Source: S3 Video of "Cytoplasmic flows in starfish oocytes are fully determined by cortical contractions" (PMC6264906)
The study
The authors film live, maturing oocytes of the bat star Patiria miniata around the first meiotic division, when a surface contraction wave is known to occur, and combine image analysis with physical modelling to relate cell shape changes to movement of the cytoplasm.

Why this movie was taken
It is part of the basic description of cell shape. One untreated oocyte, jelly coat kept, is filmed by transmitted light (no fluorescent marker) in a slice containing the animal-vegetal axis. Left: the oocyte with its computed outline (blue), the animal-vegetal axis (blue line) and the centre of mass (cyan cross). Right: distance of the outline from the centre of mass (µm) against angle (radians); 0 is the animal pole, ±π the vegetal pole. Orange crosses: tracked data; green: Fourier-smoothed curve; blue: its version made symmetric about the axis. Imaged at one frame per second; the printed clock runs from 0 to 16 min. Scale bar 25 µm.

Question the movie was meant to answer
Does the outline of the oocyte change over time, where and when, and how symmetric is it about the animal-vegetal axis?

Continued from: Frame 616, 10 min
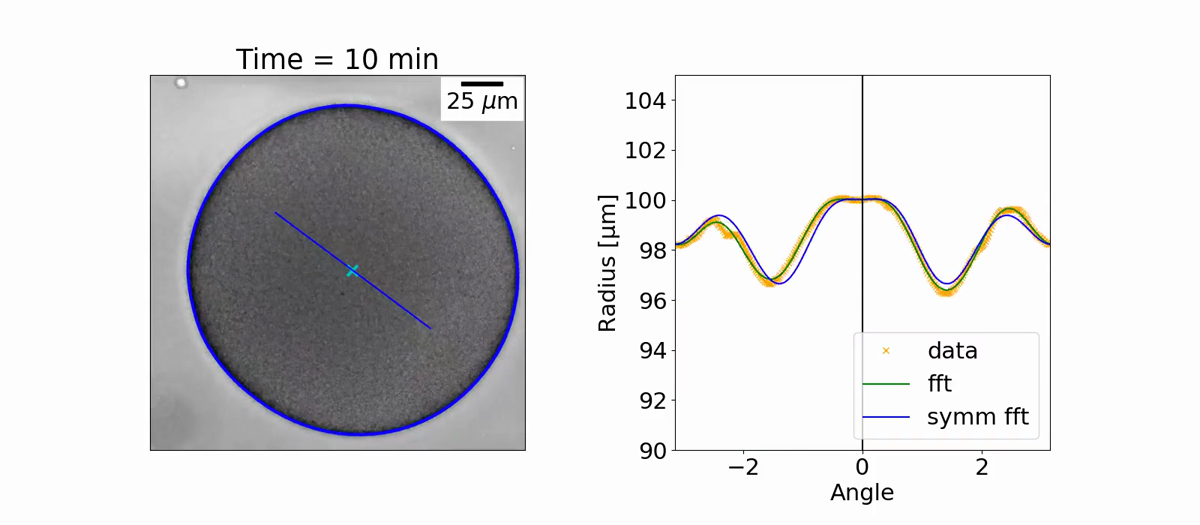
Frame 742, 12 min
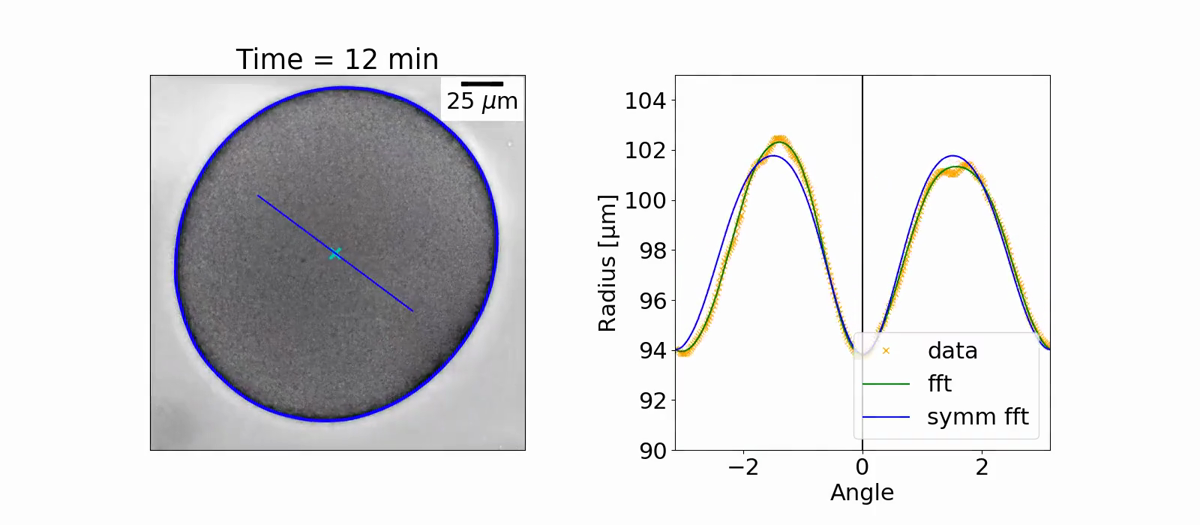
The oocyte's contraction wave now closes on the animal pole, reversing the cell's elongation into a marked flattening. The animal pole peaks at about 101.2 µm as the tense belt advances on it, then drops, fastest through 11 min, to about 94 µm. Both flanks rise to 101–102 µm as displaced cytoplasm fills the equator.

The belt is uneven: one flank's dip deepens to 95.7 µm while the other fades, so the pole first flattens off-centre.

The vegetal pole also sinks, from 98.3 to 94 µm, starting before the animal pole falls and going below its first flattening. It may be yielding passively to the changing load, or tensing again; the outline cannot distinguish these.

The cytoplasm now streams from the animal end toward the vegetal pole, the reverse of its earlier animal-ward flow. The dark granule moves back roughly 16 µm along the axis relative to the centre of mass, ending close to where it lay before the wave, and the flow is fastest on the animal side of the cell, at about 0.4 µm/s around 11 min, then nearly stops by 12 min. This is what squeezing by the animal cortex should produce. No polar body is visible yet.

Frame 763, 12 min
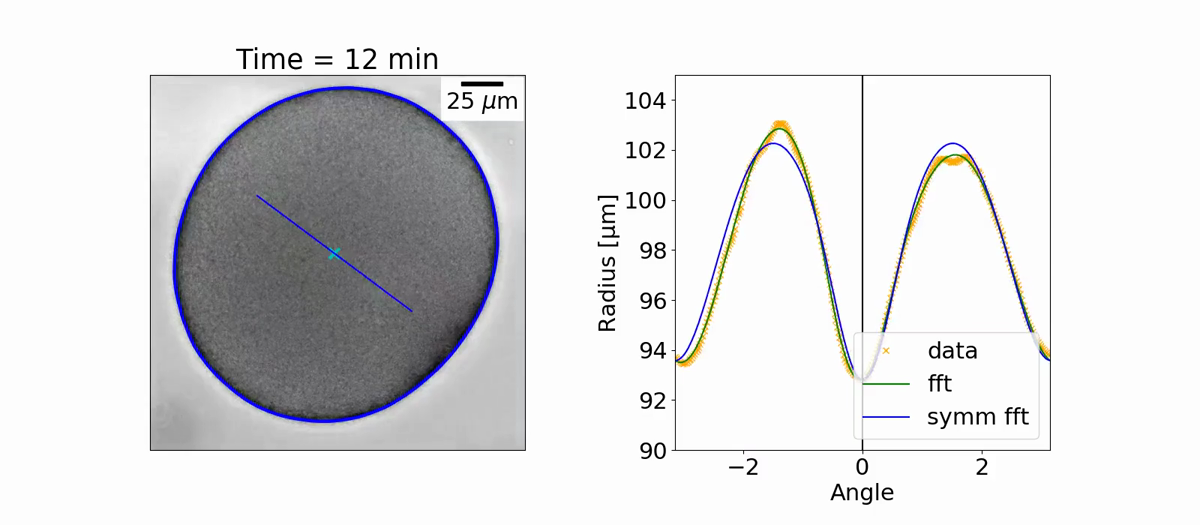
The tense belt has now converged on the animal pole, and the oocyte continues to flatten there, but more slowly than through 11 min. In about 20 seconds the animal pole sinks from about 93.9 to 92.8 µm from the centre of mass. The equatorial flanks rise from 102.3 to 102.9 µm and from 101.3 to 101.8 µm, enough to conserve volume roughly if the cell is round about its axis, so displaced cytoplasm is still filling the equator.

The vegetal pole wavers between 93.5 and 94.0 µm with little net fall. Its earlier sinking has therefore nearly stopped while the animal pole keeps going, which suggests active tension is now mainly animal, probably from Rho-driven myosin.

The animal dip, off-centre before, is now nearly centred on the pole, as expected once the belt closes into a cap. The flanks still differ by about 1 µm, and the deepest vegetal flattening lies slightly to one side. No polar body is visible yet.

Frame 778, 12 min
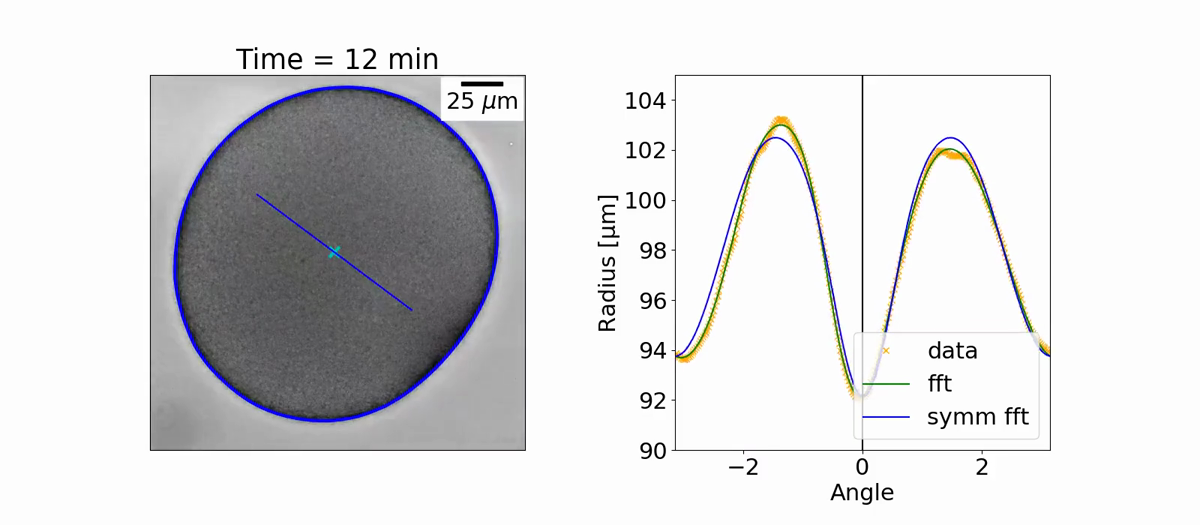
The tense cap at the animal pole still holds the oocyte flattened and may be tightening slightly further. Over roughly 15 seconds the animal pole goes from about 92.8 to 92.2 µm from the centre of mass, and the equatorial flanks edge out from 102.9 to 103.0 µm and from 101.8 to 102.0 µm. These changes are small, but they fit cytoplasm being displaced from the animal end into the equator.

The sinking is not smooth: the animal pole reaches about 92.2 µm, then both poles abruptly read farther out, by about 0.3 µm at the animal pole and 0.7 µm at the vegetal pole, before partly returning. A jump that quick, without a matching retreat of the flanks, is probably tracking error, not cortical relaxation.

The vegetal pole ends near 93.7 µm with no clear net change, which still favours mainly animal tension, probably myosin-driven. The flanks still differ by about 1 µm. There is no sustained rounding up and no visible polar body, so the wave's recovery has not clearly begun.

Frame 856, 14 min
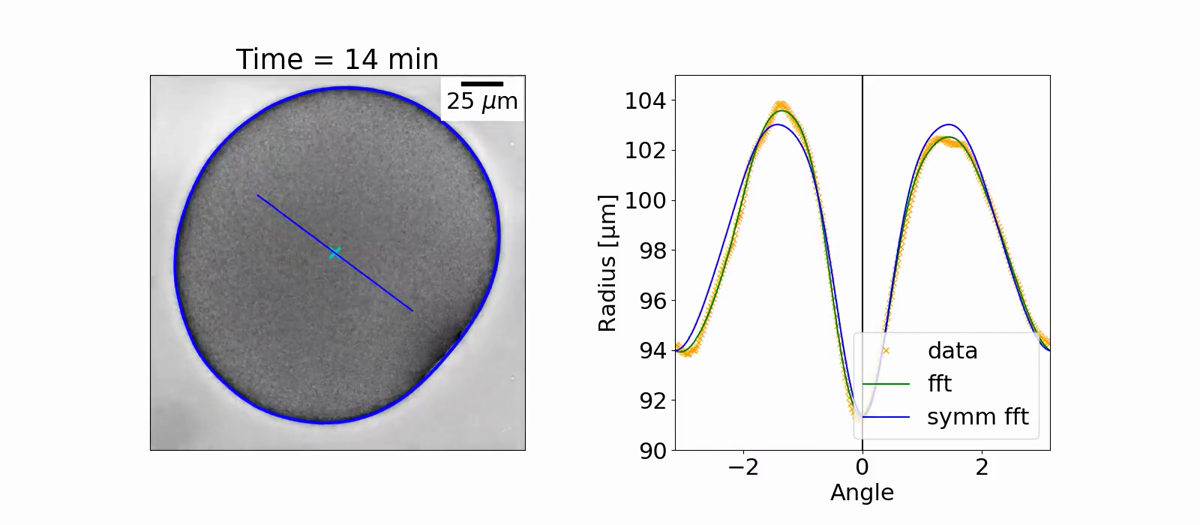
The tense animal cap of the oocyte tightens a little further, then holds, and the first polar body very probably starts to emerge there. In roughly the first 25 seconds the animal pole sinks from about 92.2 to 91.1 µm from the centre of mass, while the flanks barely change and the vegetal pole slips only about 0.4 µm. This supports tension that is still mainly animal, probably Rho-driven myosin. The whole outline then reads about 0.5 µm farther out, flanks and poles alike, most likely another measurement shift. Afterwards the animal pole stays near 91.3 µm and the flanks near 103.6 and 102.5 µm, so cortical tension and internal pressure are again close to balance.

The dark shading at the animal pole becomes stronger and more focal, and around 14 min a low translucent dome begins to stand just outside the drawn outline there, only a few micrometres tall. Its clear, yolk-free look and its place close to the axis fit a polar body beginning to protrude, although it is still faint. The smooth outline passes beneath it and does not record it. In other work, this protrusion does not depend on the strength of the contraction wave [PMC5636809]. The vegetal pole ends near 94.0 µm, too small a rise to call recovery.

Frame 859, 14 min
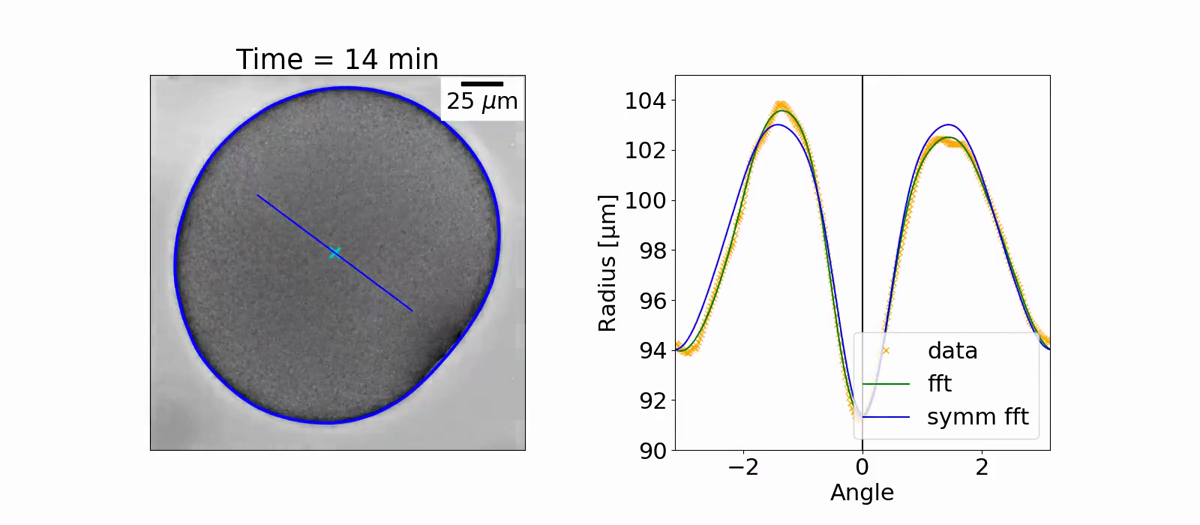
The oocyte does not visibly change: its tense animal cap still holds the cell near maximum flattening. The animal pole stays near 91.3 µm from the centre of mass, the vegetal pole near 94.0 µm, and the flanks near 103.6 and 102.5 µm. Cortical tension, probably still myosin-driven at the animal end, and internal pressure therefore remain close to balance, with no sign yet of the cortex relaxing and the cell rounding up. The interval is probably too short to show how long this plateau lasts.

The faint translucent dome, very probably the emerging polar body, remains outside the drawn outline at the animal pole. A thin light gap separates the outline from the dark, yolky edge beneath it, as expected if the dark cytoplasm dips inward at the base of clear polar-body cytoplasm. The granular cytoplasm shows no clear bulk movement.

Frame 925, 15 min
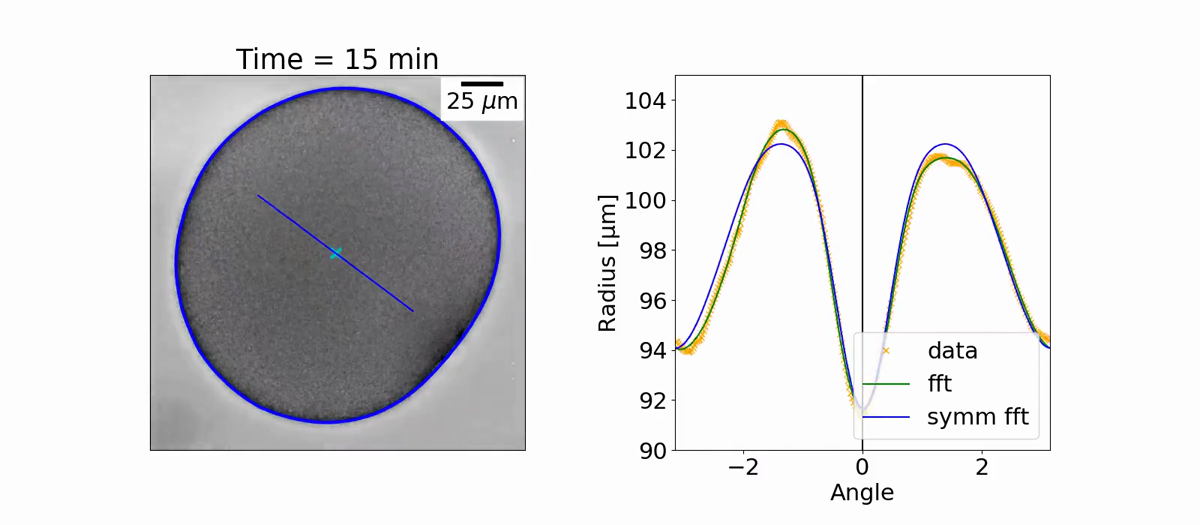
The oocyte's first polar body very probably continues to emerge while the flattened cell may be easing slightly. At the animal pole the translucent dome becomes distinct, about 13 to 15 µm across and rising roughly 6 to 7 µm beyond the drawn outline, with dark yolk pinched inward beside its base. Its clear content fits cytoplasm that excludes yolk around the outer spindle pole, but the spindle is not labelled.

The animal pole reading moves out from about 91.3 to 91.7 µm from the centre of mass, while the equatorial flanks fall from 103.6 to 102.8 µm and from 102.5 to 101.7 µm. The vegetal pole ends almost unchanged, near 94.1 µm. The flanks lose too much for volume to be conserved, because the whole outline also jumps in and out by 0.3 to 0.5 µm. Those jumps largely cancel in the difference between the higher flank and the animal pole, which shrinks from about 12.3 to 11.1 µm, mostly in the second half of the minute. Falling cortical tension, perhaps as Rho and myosin activity decline, would let pressure push cytoplasm back from the equator, but no internal flow is seen and the cap remains clearly flat, so any relaxation is slight.

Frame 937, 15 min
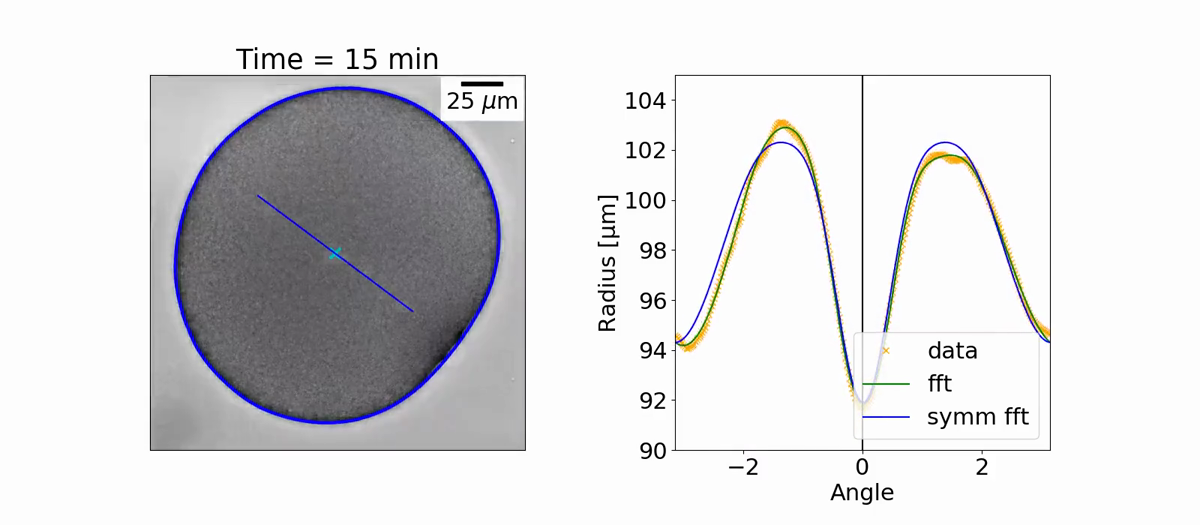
The oocyte barely changes over these few seconds, so the relaxation suspected earlier is at most slow. Its animal pole reads about 91.7 and then 91.9 µm from the centre of mass, its vegetal pole 94.1 and then 94.3 µm, and its flanks rise only about 0.1 µm, to 102.9 and 101.8 µm. Because flanks and poles move out together, most of this is probably a measurement shift. The difference between the higher flank and the animal pole stays near 11 µm, which preserves the earlier partial rounding without clearly extending it.

The animal cap therefore still bears more tension than the flanks, probably from remaining myosin activity. The translucent dome of the probable polar body holds its place and size at the animal pole, with the thin light gap between the dark cell edge and the drawn outline marking its base. The granular cytoplasm shows no clear flow.

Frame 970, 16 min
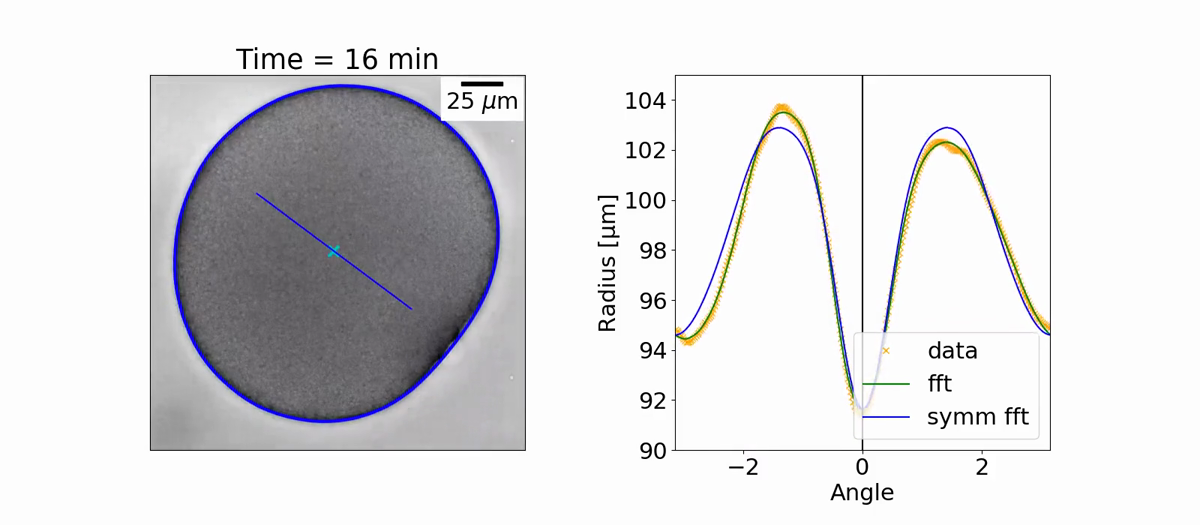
The oocyte does not continue the rounding suspected earlier; its animal cap still holds the cell strongly flattened. Over about half a minute the higher equatorial flank rises from about 102.9 to 103.5 µm and the other from 101.8 to 102.3 µm, while the animal pole ends slightly lower, at about 91.6 µm after 91.9 µm. The vegetal pole wavers and ends near 94.6 µm.

Part of this is the familiar whole-outline shift, but the difference between the higher flank and the animal pole grows from about 11 to 12 µm, nearly back to its plateau value. The earlier easing was therefore not the start of a lasting recovery: tension, probably myosin-driven, either fluctuates or was never clearly falling.

The probable polar body is now a well-defined dome, about 13 to 15 µm across and some 7 µm beyond the drawn outline. The thin light gap at its base becomes clearer, so the dark yolk there is probably being drawn inward around it, as in a closing neck, but no complete separation can be seen. The flanks still differ by about 1 µm, so the flattening remains only approximately symmetric.

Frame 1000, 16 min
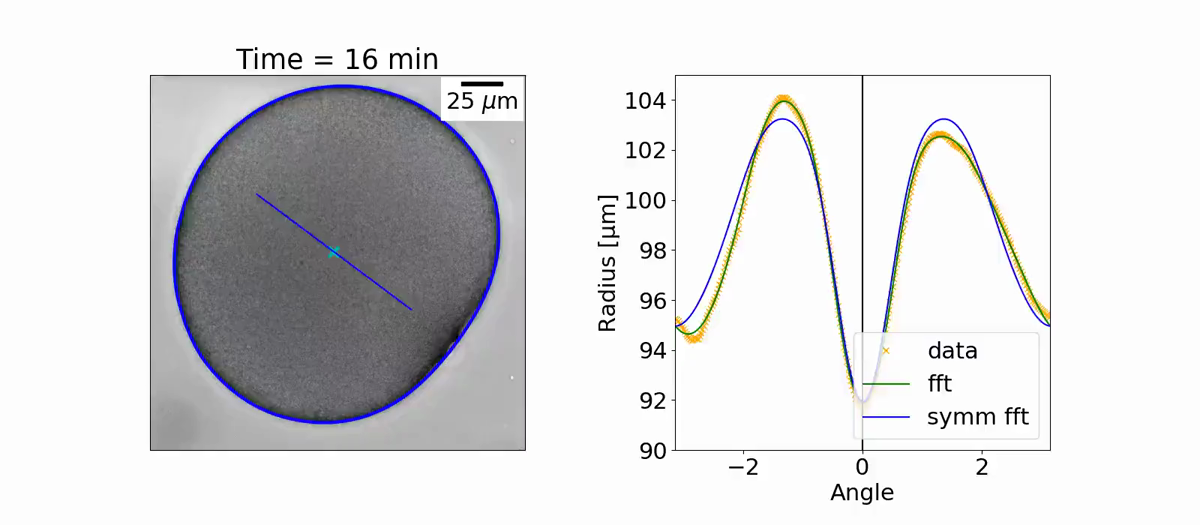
The oocyte's animal cap keeps the cell strongly flattened for about another half minute, with no sustained rounding up, while the probable polar body stays at its centre. The difference between the higher flank and the animal pole stays near 12 µm, so animal tension, probably still myosin-driven, remains close to balance with internal pressure. The poles sink by 0.1 to 0.2 µm and then, in the last few seconds, the whole outline reads 0.2 to 0.5 µm farther out, ending near 91.9 µm at the animal pole, 95.0 µm at the vegetal pole, and 104.0 and 102.6 µm at the flanks. This is most likely another measurement shift.

The vegetal pole now lies about 1 µm farther out than during the 14 min plateau, more than the flanks have gained. The vegetal cortex may therefore be slowly rounding, but the jumps make this tentative. Its deepest flattening still lies to one side, and the flanks differ by about 1.4 µm, so the cell is only roughly symmetric.

The polar body's translucent dome remains outside the outline, with the dark, uneven yolk edge and light gaps at its base. Its pinching off is not shown. In other work, closing off uses the same Rho-myosin machinery as the wave, and a polar body that fails to close is reabsorbed [PMC5636809].

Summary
The oocyte has a contractile cortex around nearly incompressible, yolky cytoplasm, so local tightening must push material elsewhere. From 0 to about 6 min it stayed nearly spherical (radius about 98–100 µm), with no internal flow and only small measurement jumps. The vegetal pole began to sink slowly at about 6 min and quickly after 7.5 min; by 8 min it had flattened to 96 µm while the flanks bulged to 101 µm. Between 8 and 10 min an inward dip moved toward the animal pole, the vegetal pole recovered and the cell briefly elongated. From 10 to 12 min the dip converged on the animal pole, which fell from about 101 to 94 µm. The cytoplasm answered with a stream along the axis, first animal-ward, then, after a reversal just before 10 min, vegetal-ward: a central granule moved about 15 µm and then back. From 12 to 16 min the animal cap stayed flattened at about 91–92 µm, with flanks at 102–104 µm and no sustained rounding. From about 14 min a translucent dome, very probably the first polar body, stood out at the animal pole. From other work, a Cdk1 gradient lowest at the vegetal pole and a Rho-myosin band drive such a wave [PMC5636809]; this unlabelled movie shows only its mechanical outcome.

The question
Yes, the outline changes, and the movie answers where and when clearly for this oocyte. It is steady at 0 and 4 min, flattened vegetally at 8 min, deformed progressively toward the animal pole through 8–12 min, and strongly flattened at the animal pole at 14 and 16 min. Symmetry is approximate and varies. At 8 min the flanks match within a few tenths of a micrometre. At 0 and 4 min they differ by 1–2 µm beside the vegetal pole, and at 14 and 16 min the equatorial peaks differ by about 1–1.4 µm. One slice cannot test symmetry around the axis, and recovery is not captured. Jumps of up to 0.5 µm come from the tracking: before the wave, the cell edge in a companion movie of the same oocyte lacks them. The smooth outline also omits the polar body.

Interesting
1. The vegetal pole flattens twice, and more deeply the second time (about 94 µm against 96 µm), with little recovery by 16 min. It could be yielding passively to the changing load or contracting again. The flattening is certain, the cause is not. In another oocyte of the study with labelled actin, vegetal cortical actin rises only once, early, and stays low while the animal cap is bright, which favours yielding. Imaging active Rho in this cell, or measuring local tension by micropipette, would test it.

2. The vegetal unevenness vanishes at 8 min but returns, with the deepest point on the same side at 0, 4, 14 and 16 min. Lasting cortical heterogeneity or jelly-coat contact could explain this. I am moderately sure of the pattern but not the cause. Removing the jelly or rotating the oocyte within it would test contact.

3. The granule ends close to its starting place along the axis, so the wave stirs the cell forward and back with little net transport there. The reversal comes as the dip passes the equator, as expected if each half is squeezed in turn. I am confident of the motion near the axis, less so elsewhere. Flow maps combined with tracking of many granules would show whether material off the axis also returns.

